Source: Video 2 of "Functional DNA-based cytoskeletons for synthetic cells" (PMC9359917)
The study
The authors build synthetic, cell-free mimics of the cytoskeleton from small DNA tiles, enclose them in cell-sized water-in-oil droplets, and test how they respond to chemical triggers. There are no living cells in the movie.

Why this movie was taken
It belongs to the tests of tiles carrying a split ATP aptamer, with its two segments on opposite ends of each tile and designed to bind each other when ATP is present. Tiles (1 µM) were mixed with 2 mM ATP, immediately enclosed in surfactant-stabilized droplets by manual shaking, and imaged directly afterwards by confocal microscopy at room temperature. Orange is apparently the fluorescent label on the DNA (probably Cy3, as on other filaments in the study; not stated for this movie), over a grey bright-field image. One panel follows a large droplet after an opening title card. The printed clock is in minutes, reaching 75 min in the last frame; frame interval and scale bar length are not stated.

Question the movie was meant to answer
Does the distribution of labelled DNA inside the droplet change over time with ATP present, and if so, how and when?

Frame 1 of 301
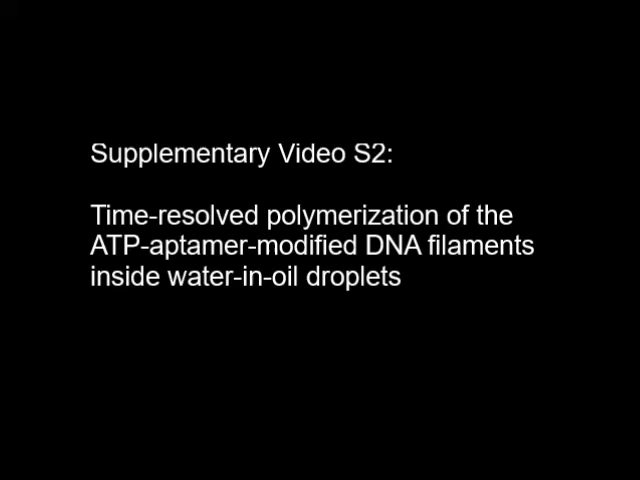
The system is a cell-free stand-in for a cytoskeleton: small DNA tiles in water, sealed inside a surfactant-lined droplet that plays the part of the cell boundary. Each tile carries the two segments of a split ATP aptamer at opposite ends. In other work the intact aptamer binds two ATP molecules cooperatively and folds as it does so, with affinities in the micromolar range (PMC7609719). Here ATP should therefore stabilize a folded aptamer assembled from the end of one tile and the end of the next, acting as a ligand that bridges the joints. This differs from actin, which binds and hydrolyses ATP; DNA tiles have no such enzymatic activity, so any assembly should be driven by binding alone.

With 2 mM ATP against 1 µM tiles, ligand is in vast excess, and growth should depend mainly on tile encounters and joint stability, although a split joint may bind ATP less tightly than the intact aptamer. Unjoined tiles are far below optical resolution and would give an even fluorescence; filaments, especially if bundled, would gather the label into fibres or clumps and deplete the surroundings.

The droplet's state cannot yet be judged, because this frame is only a title card. It announces "polymerization", which is the authors' interpretation; the coming frames must show whether, when and where the labelled DNA redistributes.

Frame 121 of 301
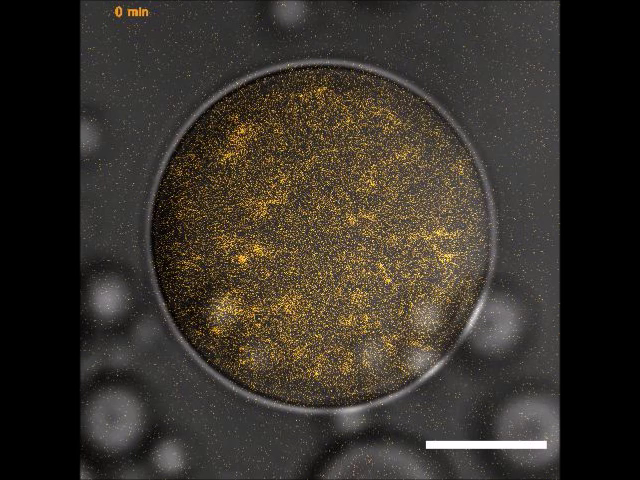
The labelled DNA fills the droplet's whole interior at the clock's zero, so most of the tiles are probably still free or in short chains too small to resolve. The distribution is not perfectly even, though: hazy, denser patches stand out from a grainy background, more than I expected for purely unjoined tiles. ATP met the tiles before encapsulation, so zero marks the start of imaging, and some joining probably occurred during mixing and shaking. Weak ATP-independent pairing or pre-existing aggregates could also give such patches, and this movie has no ATP-free droplet to exclude them. Their fuzzy, sideways-smeared outlines may mean that small clusters are drifting while the laser scans, so they cannot yet be called filaments.

The DNA stays in the water, with almost no signal in the oil, and shows no enriched rim. The surfactant-lined boundary therefore does not visibly recruit it, and any early assembly appears to be in the lumen. This is the baseline for judging later coarsening.

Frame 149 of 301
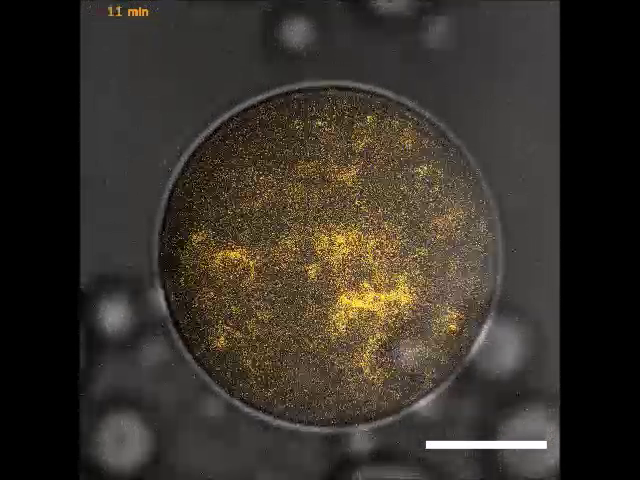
The labelled DNA is gathering from scattered haze into fewer, larger and denser assemblies, but not in one smooth run. Within 2–3 min, branched clusters stand out in the lumen, and by 4 min one forms a bright, elongated body. It then dims, and by 6–7 min most of the lumen is hazy again, with only weak patches. Either this cluster drifted out of the single optical section or it was loose enough to disperse; the frames cannot tell which. From about 7.5 min clusters reappear in several places. By 9 min one is a long, bent strand, and by 11 min the densest is an elongated mass with side arms. By now very roughly a sixth of the label in the section lies in clearly bright patches, against about a fifteenth at the start.

End-to-end joining through ATP-bound aptamers probably lengthens the filaments, but such joints alone would not make structures this wide. Filaments probably also entangle or stick side by side when they collide, so drifting clusters merge. Non-specific aggregation remains possible.

Plenty of label stays dispersed between the clusters, so assembly is incomplete. The rim is still not enriched, which supports assembly in the lumen rather than on the surfactant layer.

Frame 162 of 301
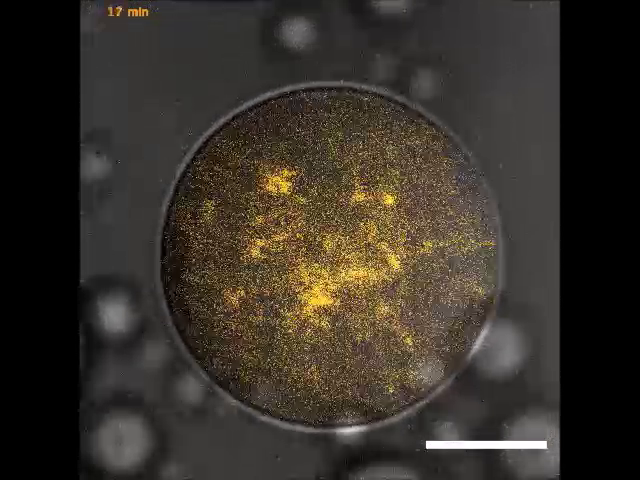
The tile assemblies keep gathering label while they move and rearrange. The bright patches now hold roughly a quarter of the label in the section, against about a sixth at 9–11 min, while the signal of the whole section stays within about a tenth, so coarsening has not slowed. One large mass can probably be followed through this interval: at 12–13 min it has two dense lobes joined by haze, by 14 min they lie close together, and at 15 min they appear as one diffuse body. It then stretches out, and by 17 min it is a branched mass nearer the droplet's middle. The lobes may have merged, but a loose three-dimensional network turning through the optical section would look similar.

With no motors present, thermal motion and flow inside the droplet probably carry and bend this network. Its dense core and hazy arms suggest loosely entangled filaments or bundles rather than a rigid, compact precipitate. Smaller clusters come and go, probably by drifting through the section.

Plenty of label remains dispersed, and the rim is still not enriched. The thin line reaching the boundary at 17 min runs along the probable scan direction, so it may be motion smear rather than a filament anchored there.

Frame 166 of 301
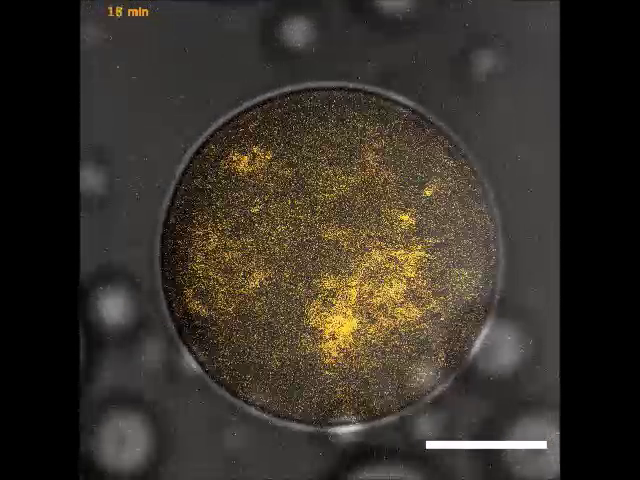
The largest tile assembly holds together as one loose, flexible body while it drifts and reshapes. From 17 to about 18 min, its dense core stays linked by a hazy bridge to a second lobe. The narrow side arm seen at 17 min broadens into that lobe. In the last half-minute the whole mass then moves away from the droplet's middle, its core shifting by about a third of the scale bar. Core and lobe travel together, which strengthens the case for a connected network over clusters that merely overlap in passing.

A shift this large and this quick, shared by the whole mass, suggests that internal flow carries it, though the bodies may also be turning through the section. The bright area hardly changes, so this is transport and reshaping with little visible growth. Small satellites appear and vanish too quickly to follow, so I cannot count any as having fused.

The line that reached the boundary is gone, which argues against a stable anchor there. Dispersed label remains, and individual filaments are still unresolved.

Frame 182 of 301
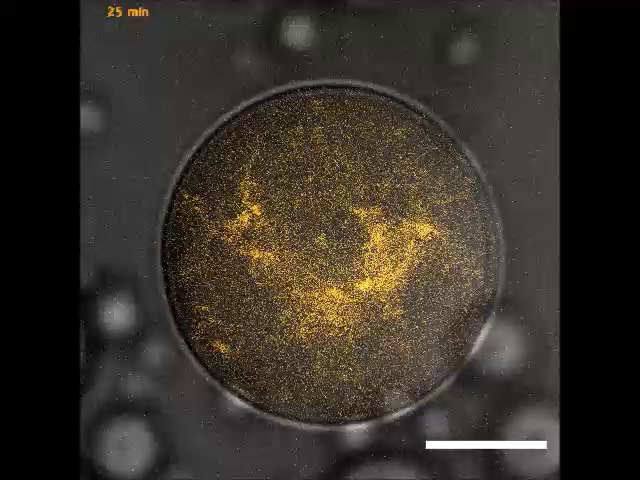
The tile assemblies are now organised as an open, branched network rather than closing into a compact clump. From about 18 to 25 min, the main mass stays in the same half of the droplet and keeps two linked dense regions while reshaping from minute to minute. At about 19–20 min it puts out tapered arms, and at 20–22 min a chain of smaller clusters curves from it around a darker middle. By 25 min it has opened into a curved band. Faint haze extends from this band toward a separate branched cluster on the other side, so the two may be parts of one network whose links lie partly outside the optical section.

This weakens the case for a dense precipitate, which would more likely stay compact. ATP-bridged filaments that entangle or bundle would give a flexible mesh that thermal motion and flow can bend. Slender streaks at 22 min fit bundles, though single filaments remain unresolved. The core looks no denser than at 18 min, but the bright mass covers more of the section and the haze around it thins slightly, so label is probably still being captured slowly while the network rearranges. Dispersed label persists and the rim is still bare.

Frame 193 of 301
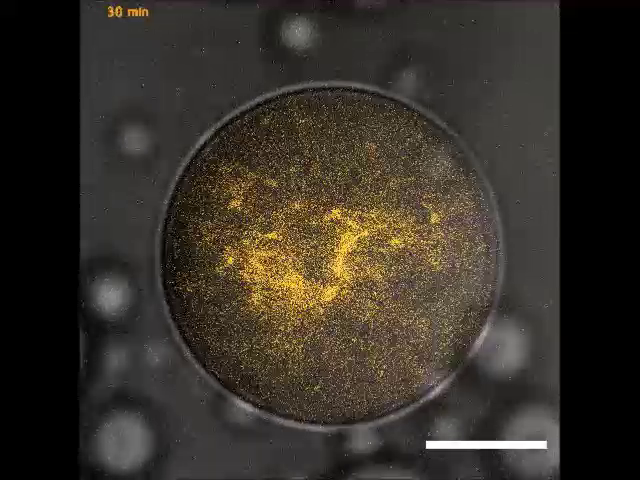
The tile network is still being bent and carried around rather than growing steadily. Between 25 and 27 min the curved band draws into a broad, mottled mass. It loosens again by 28 min, with dimmer gaps inside it, then shifts toward the droplet's middle. By 30 min it is an open V, with one narrow, dense limb and one broad, hazy limb. The droplet itself stays in place, so the movement is internal, probably from thermal motion and flow turning a flexible mesh through the optical section. The narrow limb fits filaments bundled side by side, although a sheet-like region seen edge-on would look similar.

The cluster across the lumen shifts, fades from the section and reappears without keeping step with the main mass. This weakens my earlier suggestion that the two are linked, though a slack connection is possible. Dispersed label persists and the rim remains unenriched, so I see no clear net gain in assembly over these five minutes.

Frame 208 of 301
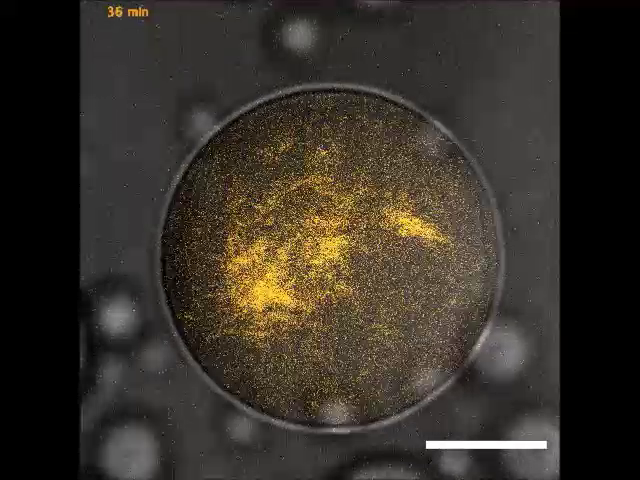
The tile network now spans much of the lumen, holds more of the label and keeps its layout for longer, which suggests that more of it is mechanically connected. The V breaks up into a mottled mesh just after 30 min. From 32 to 36 min, though, the same sequence can be followed: a dense lobe, a second lobe nearer the middle and a tapered arm reaching across the lumen. This partly restores the link I had doubted, because haze joins arm and lobes at 33–35 min, although that bridge is faint by 36 min.

The arm swings up and down from minute to minute while the lobes shift less, as expected of a flexible bundle on a bulkier, slower-moving mesh. Between 30 and 34 min the dense parts brighten and the share of label in them rises from roughly a third to two fifths, while the signal of the whole section rises only slightly. That favours real consolidation, probably by collision and side-by-side sticking, over a simple turn of the mesh into the section, though turning could contribute. The arm nears the boundary at 34 min but withdraws, so nothing indicates anchoring. Dispersed label still remains.

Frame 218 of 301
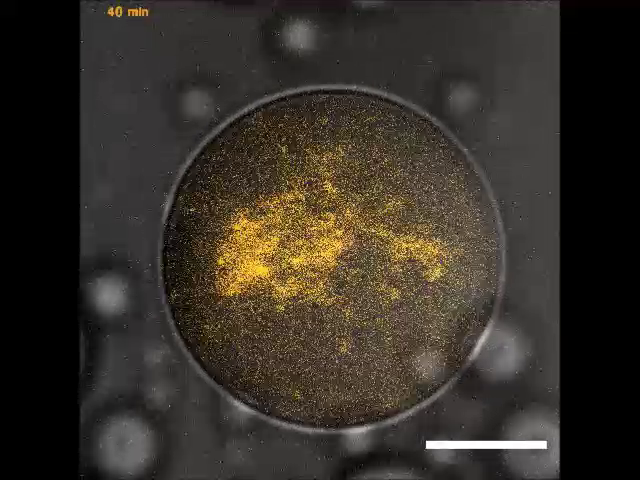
The tile network keeps its overall layout from 36 to 40 min, so it now seems to be held together as one slow, loose mesh. The two lobes stay side by side and are joined by mottled label from 37 min, although the gap between them partly reopens at 39 min. This looks more like flexing of a porous mesh than steady fusion. The arm across the lumen dips, broadens and sharpens again, and at 40 min a narrow strand runs from it to the inner lobe, strengthening the link that was faint at 36 min.

A slender strand also projects from the main mass at 39 min but is not distinct a minute later, probably because it bent or left the optical section. Such strands fit filament bundles. Slower rearrangement would be expected of a larger network with more drag and more contacts, though weakening internal flow could also explain it. Dispersed label persists, the rim stays bare, and net growth is not clear.

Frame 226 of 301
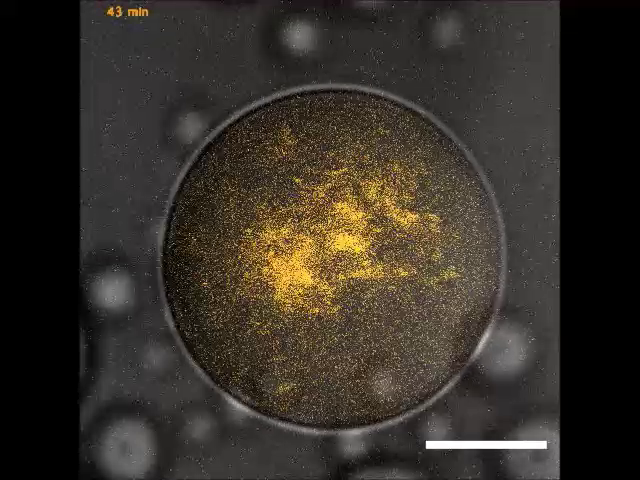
The tile network moves as a connected but flexible mesh, and its far arm swings in toward the lobes. The two lobes can be followed throughout, while the arm is a straight, tapered bundle at 41 min, curves over a dark gap by 42 min, with haze arching back to the main mass, and is a shorter patch close to the inner lobe by 43 min. The outer lobe shifts toward the droplet's middle over the same period. That coordinated movement supports a physical link between arm and lobes.

With no motors, this need not be contraction: turning of the mesh would foreshorten it in a single section, though new side-by-side contacts could also draw parts together. A band below the inner lobe, joined to the outer lobe, persists from 42 min and appears as a longer, slender strand at the end. It is probably a bundle rotating into the section, although smear along the scan could exaggerate its length. The lobes stay separate and dispersed label remains, so net growth is still unclear.

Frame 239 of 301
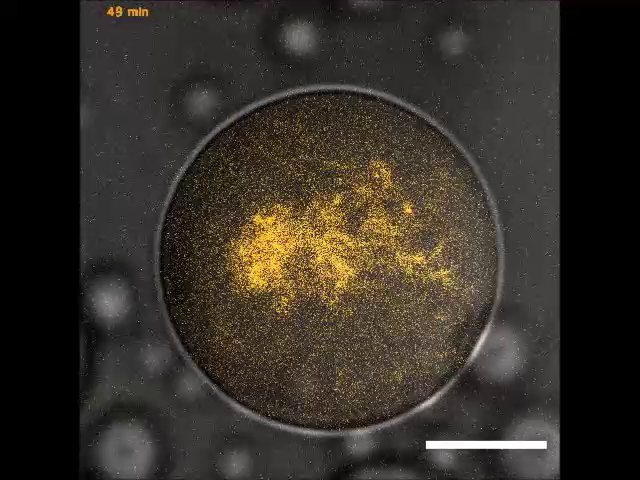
The tile network keeps flexing as a connected, porous mesh, and the far arm's inward swing proves reversible. By 44 min the arm again reaches outward from the lobes, so the shortening at 43 min was more likely turning or bending than lasting contraction. The slender band below the inner lobe is lost from the section by 46 min.

The two lobes draw close at 45–46 min, around a dark pore at first. They then part below while label still bridges them above at 48 min, and the outer lobe drifts back toward the boundary. Repeated contact without rounding up argues against liquid-like droplets, which would be expected to coalesce, and fits entangled or bundled filaments. By 49 min the inner lobe is looser, and patchy haze runs from it to a forked strand on the far side, probably bundles meeting or splaying.

Dispersed label remains and the rim is bare, so this is mainly rearrangement without clear net growth.

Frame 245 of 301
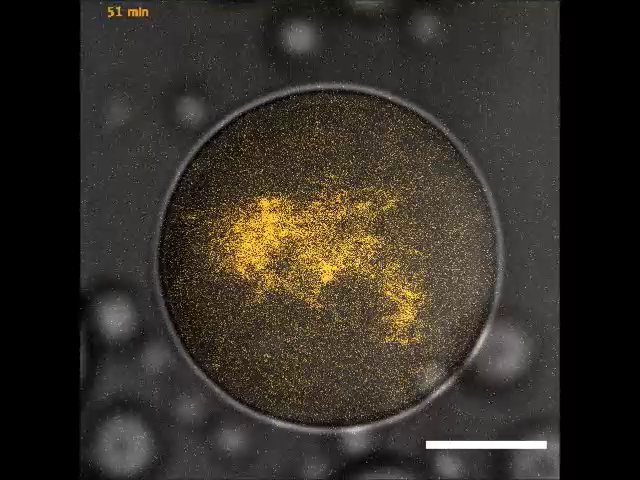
The tile network now behaves as one jointed mesh, with a stiff-looking core and a mobile outer limb. The two lobes keep their arrangement and stay bridged along the top from 49 to 51 min, arching over a dark pore that is partly closed below at the end. The inner lobe keeps a compact dense spot throughout, probably a knot where many filaments cross or bundle.

The far strand loses its fork soon after 49 min and swings downward. By 51 min it is a short, denser limb nearer the middle, joined to the inner lobe by haze. The fork was therefore probably not a stable branch point. The limb's brightening fits bundles folding together or turning into the section, while the fading of the looser label above it at 51 min fits the same turn carrying other parts out of focus.

Dispersed label remains and the rim is bare, so this is again mainly rearrangement, without clear net growth.

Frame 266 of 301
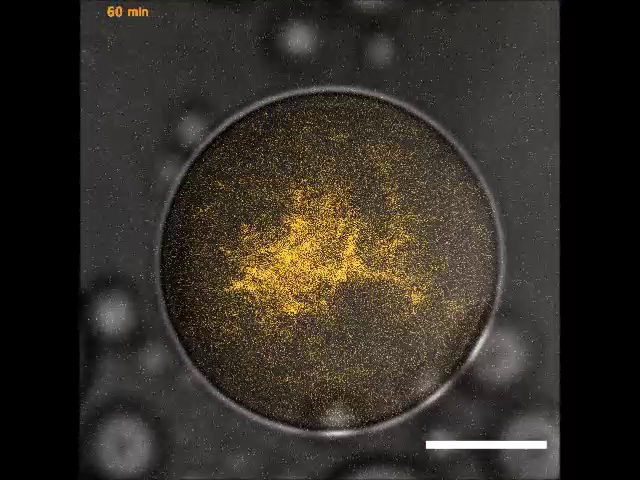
The tile network keeps its core architecture for about seven minutes, then folds over the last two minutes or so into a single broad mass. From 51 to 58 min the two lobes stay bridged and the inner lobe's dense knot can be followed, so these contacts outlast the continual flexing. Small dark pores open and close, including one that makes the outer lobe look ring-like at 54 min, as expected of a loose mesh of bundles.

The far limb is more mobile: it swings toward the boundary by 54 min, thins and dims at 55 min, is a bright, compact piece again at 57 min, and loosens into patches by 58 min, never staying at the rim. At 59 min the lobes are joined across a broad bridge with the knot still set in it; by 60 min the pore between them has closed, the knot is no longer distinct, and a thin strand runs from the inner lobe toward the far patch, supporting a physical link. The brightest parts dim slightly as this happens and no label is gained in the section, so the mesh is probably turning or folding rather than polymerizing further; later frames must show whether the new shape lasts. Dispersed label remains.

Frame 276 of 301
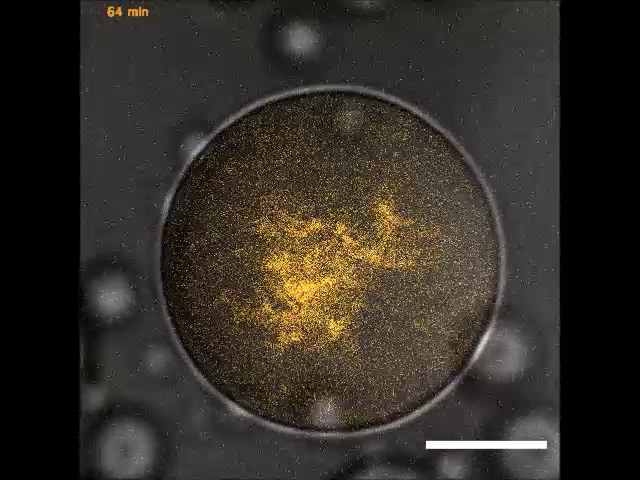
The tile network stays gathered as one broad, connected mass, so the merging seen at 60 min lasts at least four more minutes, but it remains a porous mesh. At 61 min label encircles a dimmer pore in the inner part, which soon fills with haze. This makes irreversible collapse less likely than folding and turning of linked bundles through the optical section.

The outer lobe swings down and toward the middle from 61 to 64 min, tilting the whole mass. Meanwhile the far limb rises into a narrow strand by 62 min, then shortens into a patch, and by 64 min a distinct bridge joins it to the main mass. These movements fit a turning, flexible body whose parts are tethered, with thermal motion and internal flow the probable drivers. New side-by-side contacts could have thickened the bridge, but rotation into the section would look the same.

Dispersed label remains and the rim is still not enriched, so net growth is not clear.

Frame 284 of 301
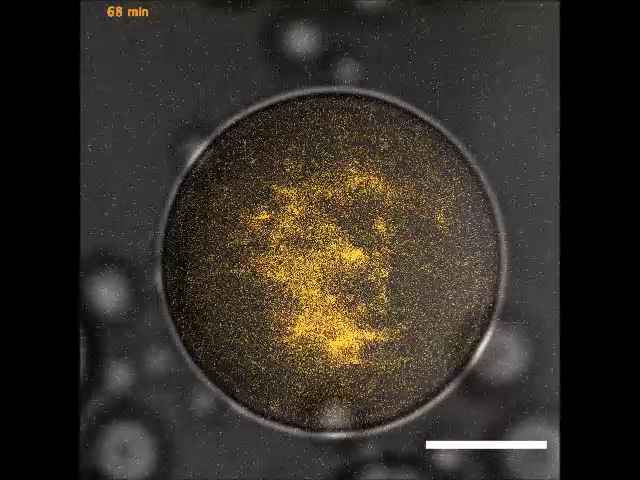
The tile network stays connected but opens from a broad mass into a longer, more porous mesh, so the gathering seen at 60–64 min was not lasting compaction. At 65–66 min its lower end forms a dense-walled loop around a small pore, which can be followed for about a minute before label fills it by 67 min. Such a loop fits bundles that bend and cross, though a folded sheet cut by the optical section would look similar.

The distinct bridge of 64 min soon blurs into haze, which weakens the idea that new side-by-side contacts had durably thickened it. The far limb becomes diffuse by 66 min, and by 68 min thin, patchy strands border dark gaps on that side of the mass. These are probably slack bundles turning into the section, while the denser spine beside them persists and its lower end shifts toward the droplet's middle.

Dispersed label remains and the rim is bare, so rearrangement still outweighs any clear growth.

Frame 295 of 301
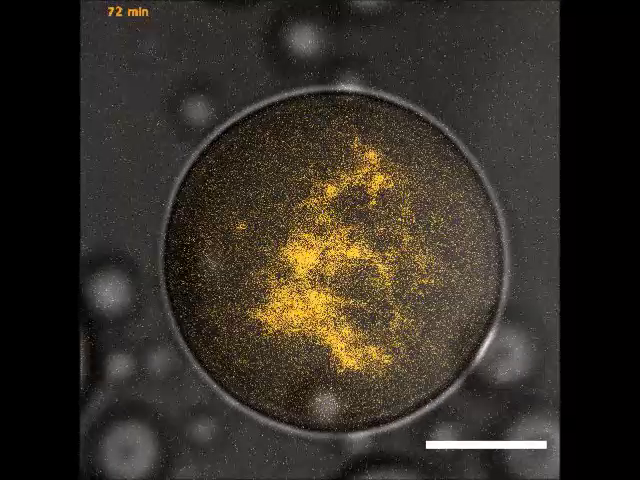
The tile network opens into a clearer branched mesh and holds that layout for about three minutes, probably because large linked bundles turn slowly and many contacts share the strain. By 69 min the upper haze has resolved into a thin, arched arm, while the core and its lower limb form a C around a darker pore. This C can be followed to 72 min, although haze and faint strands partly cross its pore at the end.

The arm's link to the core is weaker: it thins, shows a gap at 71 min and is bridged again at 72 min. A slack bundle leaving and re-entering the optical section explains this more simply than ATP-bridged joints breaking and re-forming.

Judged at one brightness level, the largest connected body now spans nearly two scale bars, against about one at 11 min. This supports assembly into a larger network over the hour, though orientation contributes and spans of about one and a half bars were already reached by 30 min. Dispersed label remains and the rim is bare.

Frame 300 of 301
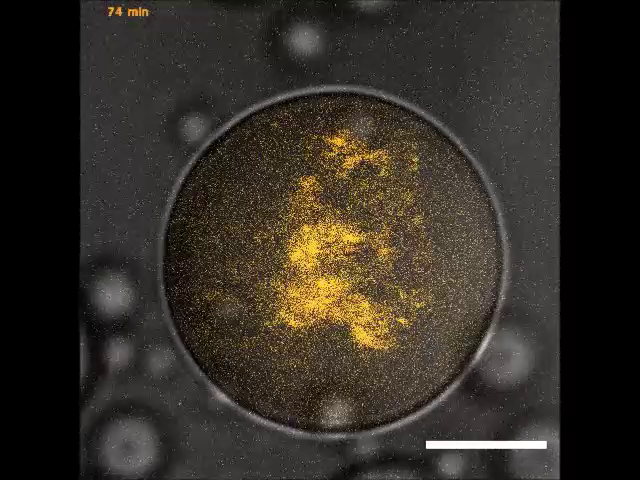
The tile network keeps its C-shaped core to 74 min, while its upper arm is linked only weakly, if at all. The two dense lobes and lower limb persist as the limb draws up toward the droplet's middle and the pore narrows, which fits slow flexing or turning of a connected mesh. The arm splits at 73 min into a small knot near the core and a separate outer piece. The knot then fades to haze, and by 74 min a short stub points from the core toward the outer piece across a gap. A slack bundle outside the optical section could still join them, but separation is now harder to exclude.

Overall, the redistribution was spread over about the first 35 min rather than finished early. The share of label in bright assemblies rose from under a tenth to roughly a sixth by 11 min, a quarter by 17 min and two fifths by 35 min, and has changed little since, while the mesh kept moving. That fits ATP-bridged filaments that bundle or entangle, but without an ATP-free droplet here, ATP dependence is not proven. Dispersed label remains and the rim is bare, so assembly is incomplete and stays in the lumen.

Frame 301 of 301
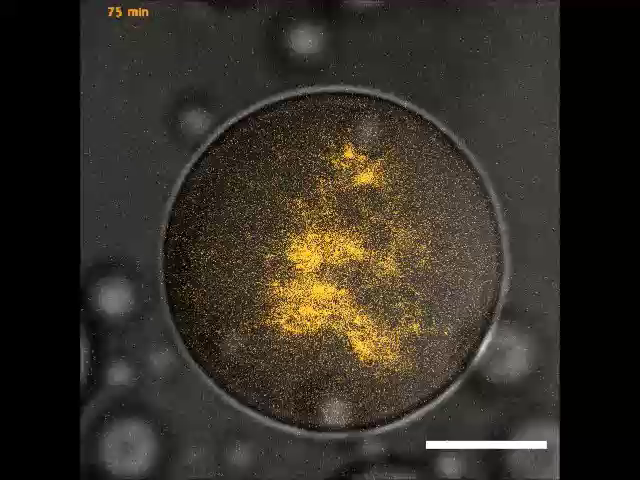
The tile network ends the movie as it has been for several minutes: a connected C-shaped core that flexes without clear growth. Both dense lobes keep their places and stay joined by a narrow neck, so these contacts outlast the motion around them. The lower limb stretches outward again, reversing its earlier draw toward the droplet's middle, which fits bending or turning better than contraction.

The short stub pointing from the core loosens into faint, patchy haze. The outer piece gathers into a smaller cluster with one dense spot and shifts slightly toward the core. The haze reaches toward it, so a slack tether remains possible, but neither a link nor a separation is shown.

Label is still dispersed through the lumen and the rim is bare. That probably reflects unjoined tiles, short chains or out-of-focus filaments, so I cannot tell whether assembly has reached a balance or is only slow.

